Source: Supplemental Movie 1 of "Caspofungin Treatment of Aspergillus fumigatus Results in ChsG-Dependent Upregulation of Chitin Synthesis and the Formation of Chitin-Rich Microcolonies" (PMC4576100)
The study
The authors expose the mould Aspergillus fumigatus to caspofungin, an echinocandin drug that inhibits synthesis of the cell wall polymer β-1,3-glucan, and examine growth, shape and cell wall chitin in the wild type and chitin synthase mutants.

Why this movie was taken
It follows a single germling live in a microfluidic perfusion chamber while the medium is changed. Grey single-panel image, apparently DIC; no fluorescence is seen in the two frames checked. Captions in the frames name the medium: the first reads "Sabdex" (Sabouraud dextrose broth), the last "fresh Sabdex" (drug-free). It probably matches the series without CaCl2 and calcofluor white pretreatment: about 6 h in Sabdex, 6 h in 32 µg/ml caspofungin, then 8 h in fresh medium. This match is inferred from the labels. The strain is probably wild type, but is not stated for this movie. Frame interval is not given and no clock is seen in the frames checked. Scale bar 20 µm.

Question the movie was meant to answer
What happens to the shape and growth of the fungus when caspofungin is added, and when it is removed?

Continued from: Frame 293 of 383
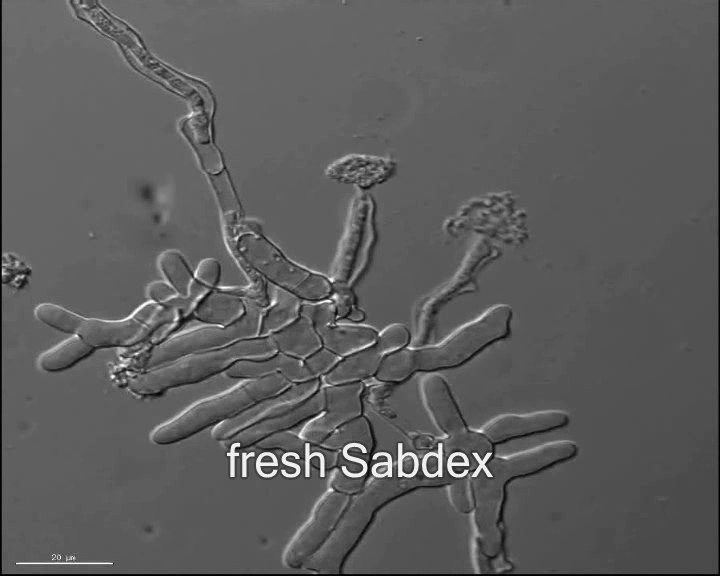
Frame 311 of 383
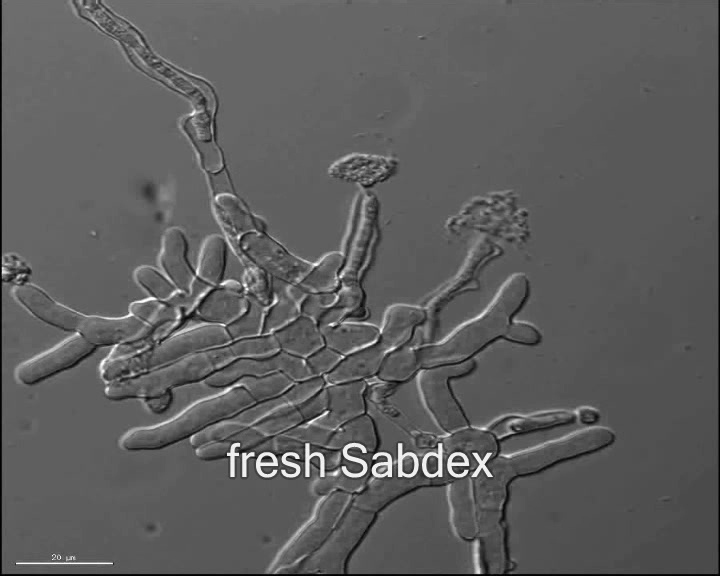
Regrowth in drug-free medium continues over two growth steps, but a finger begun after washout now bursts. In the first step, the middle spore-end finger ejects a small compact clump from its apex, and its contents shrink from a narrowed wall. Removing the drug therefore does not protect every new tip, even one whose wall was made entirely in fresh medium. Residual drug or incomplete wall repair could explain this. The adjoining cell stays smooth, probably protected by a basal septum or a plugged pore.

The lower spore-end finger adds about 4 µm per step, while the uppermost broadens and turns or buds sideways at its apex. The finger beside the first branch forks into two rounded tips, the upper advancing farther, so its angular end preceded splitting, not failure.

The bud at the end of the shorter hooked-branch arm comes into focus as a rounded tip over or within the dead main tube and advances, so that arm is alive and growing again. Another lobe grows near the arm's base. Tip splitting remains frequent, so thin, dominant hyphae have not returned.

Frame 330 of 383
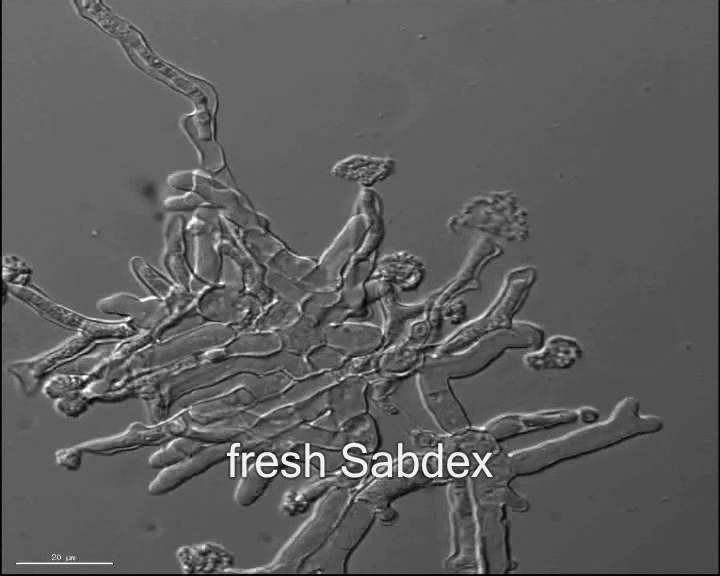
A wave of tip failure sweeps the regrowing mycelium in drug-free medium, so apical wall is still being made too weak. In the first step, both split third-branch apices lose smooth contents and the lower one flares open; a finger beside them and the lower tip of the forked finger by the first branch expel cytoplasm. Over two further steps, more clumps appear beside the first branch, among the left-hand fingers and below. The fork's upper arm turns granular too. Tip splitting was therefore a poor sign of recovery.

Residual caspofungin is one explanation, perhaps falling to a level that still blocks glucan synthase while compensatory chitin synthesis wanes; osmotic or light stress could contribute. In *Candida albicans*, too, cells kept lysing for hours after caspofungin was washed out [PMC12884456].

Many central compartments stay smooth, probably protected by septa and plugged pores, and growth persists. The uppermost spore-end finger turns and adds roughly 15 µm, the lower one about 10 µm before forking. The outgrowth from the shorter hooked-branch arm splits into two blunt tips that cross the dead main tube, and the lobe near that arm's base lengthens along the burst arm.

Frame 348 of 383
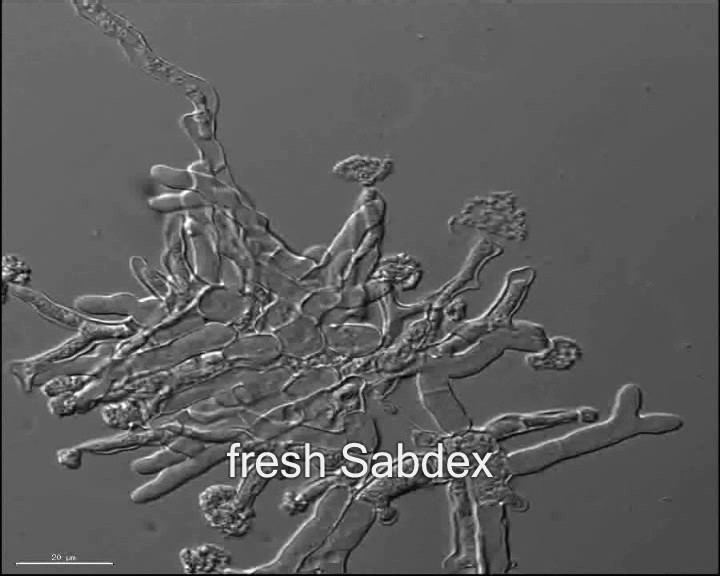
The regrowing mycelium keeps losing apices in drug-free medium while its intact neighbours extend, so repair is uneven between cells. In the single growth step here, a smooth finger below the central mass bursts, leaving a large granular clump and a narrowed, coarse tube. A second clump appears at the end of a finger among the left-hand group, and the long compartment behind it turns coarse. Fewer new bursts than before may mean the wave is easing, but one step cannot establish that.

Both blunt tips crossing the dead main tube advance about 4 µm, the lobe beside the burst hooked-branch arm about 5 µm, and the surviving lower-left fingers about 4 µm, with new cross-walls near their bases that would limit further loss. The lower spore-end fork's two tips each add about 4–5 µm, so this fork is a working branch, whereas the uppermost finger barely moves.

Splitting thus predicts neither recovery nor failure. Local differences in wall repair or stress seem likelier than a uniform drug effect.

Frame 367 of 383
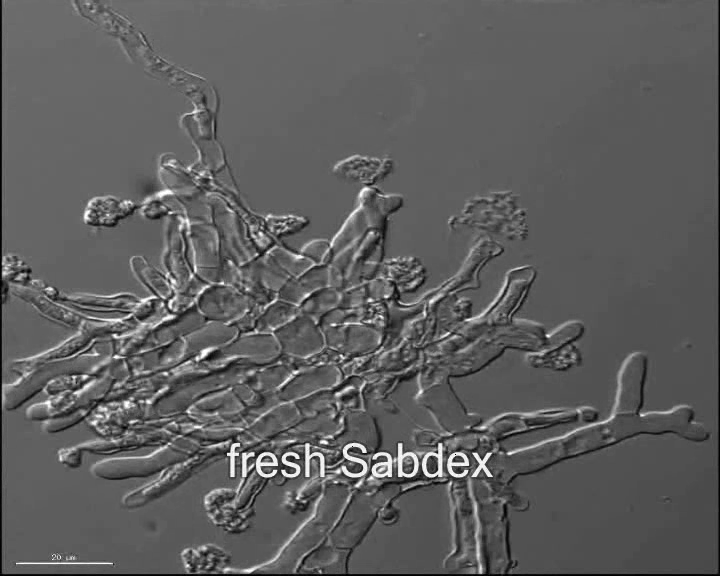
The mycelium keeps cycling between extension and tip rupture in drug-free medium, so my suggestion that the wave was easing was wrong. In the first of two steps, both blunt tips crossing the dead main tube collapse, leaving one clump well beyond the lower tip and another beside the tube. A smooth finger at the lower left also narrows and coarsens. In the second step, further material appears near the lower crossing tip. These cells were advancing just before failure, so extension does not show that a wall is sound.

Survivors still elongate. The upper arm of the lower spore-end fork adds about 8 µm and now has a basal cross-wall, while the other arm adds about 6 µm and splits again. The upper lower-left finger gains about 8 µm, but the finger beside it, the one that coarsened, nearly stops.

A narrow, smooth tip emerges beside the uppermost spore-end finger's end. The lobe growing along the burst hooked-branch arm passes that arm's old tip and pushes out a rounded bud. Septated central cells probably supply this regrowth, while wall assembly at the apices remains unreliable.

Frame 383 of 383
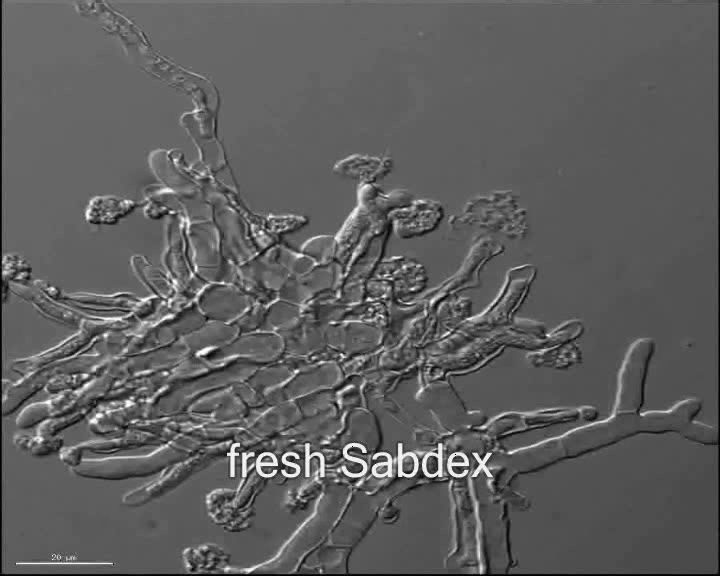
The mycelium ends the movie still losing tips while others grow, so about normal form has not returned by the last drug-free image. In the single growth step here, the broad, smooth lobe that had grown along the burst hooked-branch arm bursts just beside its apical bud, expelling a large granular clump as its contents coarsen. A left-hand finger leaves another clump. The uppermost spore-end finger also coarsens and shrinks from its wall, and the narrow tip at its end stops advancing.

The lower spore-end fork's upper arm adds about 3–4 µm and its other arm reaches the edge of view, a lower-left finger gains about 4 µm, and a rounded lobe enlarges beside the dead main tube. Many septated inner compartments remain smooth and can probably seed further tips.

Caspofungin thus burst growing tips but spared compartments that resumed broad, branched growth under the drug. Washout allowed elongation without reliable tip integrity, perhaps because glucan synthesis and compensatory chitin were poorly matched; DIC cannot test that.

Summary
The fungus grows by adding wall at its tips, while septa divide older hyphae into compartments that can survive separately. In Sabdex (frames 1–110; no clock, but about 30 min per image if the inferred hours are right), a germling extended one tube, formed septa and made three lateral branches. After the water rinse, in the first caspofungin image (128), it was intact, but its branches had almost stopped extending and one was swelling. In the next image (137), the first and third branches had burst near their tips, probably because turgor stretched new wall lacking β-1,3-glucan. The compartment between two septa survived and swelled. Living cytoplasm also persisted near the spore. From frames 156 to 220, still in drug, these survivors formed lobes, cross-walls and then stout, blunt tubes, one probably inside a dead shell. In fresh Sabdex (images from 239), growth continued, mostly as tubes about 5–6 µm wide, but tips kept bursting, with a wave at frames 312–330 and losses until 383. Some septated central cells and a spore-end branch remained intact at the end.

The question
The movie answers this partly. Caspofungin was followed by near-arrest, bursting of two visible tips, then swelling and broad, densely branched growth from surviving compartments (128–220). It therefore damaged growing tips without stopping all growth. After removal, growth continued as blunt fingers, at first only slightly narrower than the drug-era tubes (248–293), with a long, fairly even branch near the spore end by 383. Much of the mycelium stayed blunt and crowded, and many tips burst (294–383), so recovery was incomplete. The change in form under drug is clear, although the rinse may have contributed to the first arrest. The cause of later bursting is not clear: there is one germling, no drug-free control of equal duration, no clock, and DIC cannot show glucan or chitin. In a companion movie of the same paper, a fluorescent wall stain, probably calcofluor white, more than doubles in brightness as lobed tufts regrow from lysed hyphae. That fits extra chitin, though overlapping tips and dye uptake also add signal.

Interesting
1. Bursting continued long after washout, even in a finger begun in fresh medium (294, then 312–368). Retained drug, mismatched wall repair, or osmotic or light stress could cause it. In *Candida albicans*, lysis also went on for 5 h after washout, in microfluidic plates that held back little drug [PMC12884456]. The bursting is clear; its cause is uncertain. Test with untreated, mock-exchange and osmotically supported chambers, tracing drug with a labelled echinocandin and staining glucan and chitin.

2. Living tips probably grew through dead hyphae: one emerged at the ruptured third-branch end (211–220), and another advanced behind the spore-end septum (257–293). Intrahyphal regrowth, including back toward the spore, is known in caspofungin-treated *A. fumigatus* [PMC12884456]. Whether old wall supports weak new wall is not. I am fairly confident of growth through both shells, but not of any benefit. Test with cytoplasmic GFP, confocal imaging and laser-killed compartments without drug.

3. Survivors made many cross-walls in caspofungin (156–220), and later bursts often spared adjoining cells. Mutants that cannot make septa lose viability under echinocandins [PMC8376064], so containment is well supported; whether the drug induces extra septa here or they simply accompany dense growth is uncertain. Compare septum spacing with untreated growth of equal density, and test Woronin-body mutants.

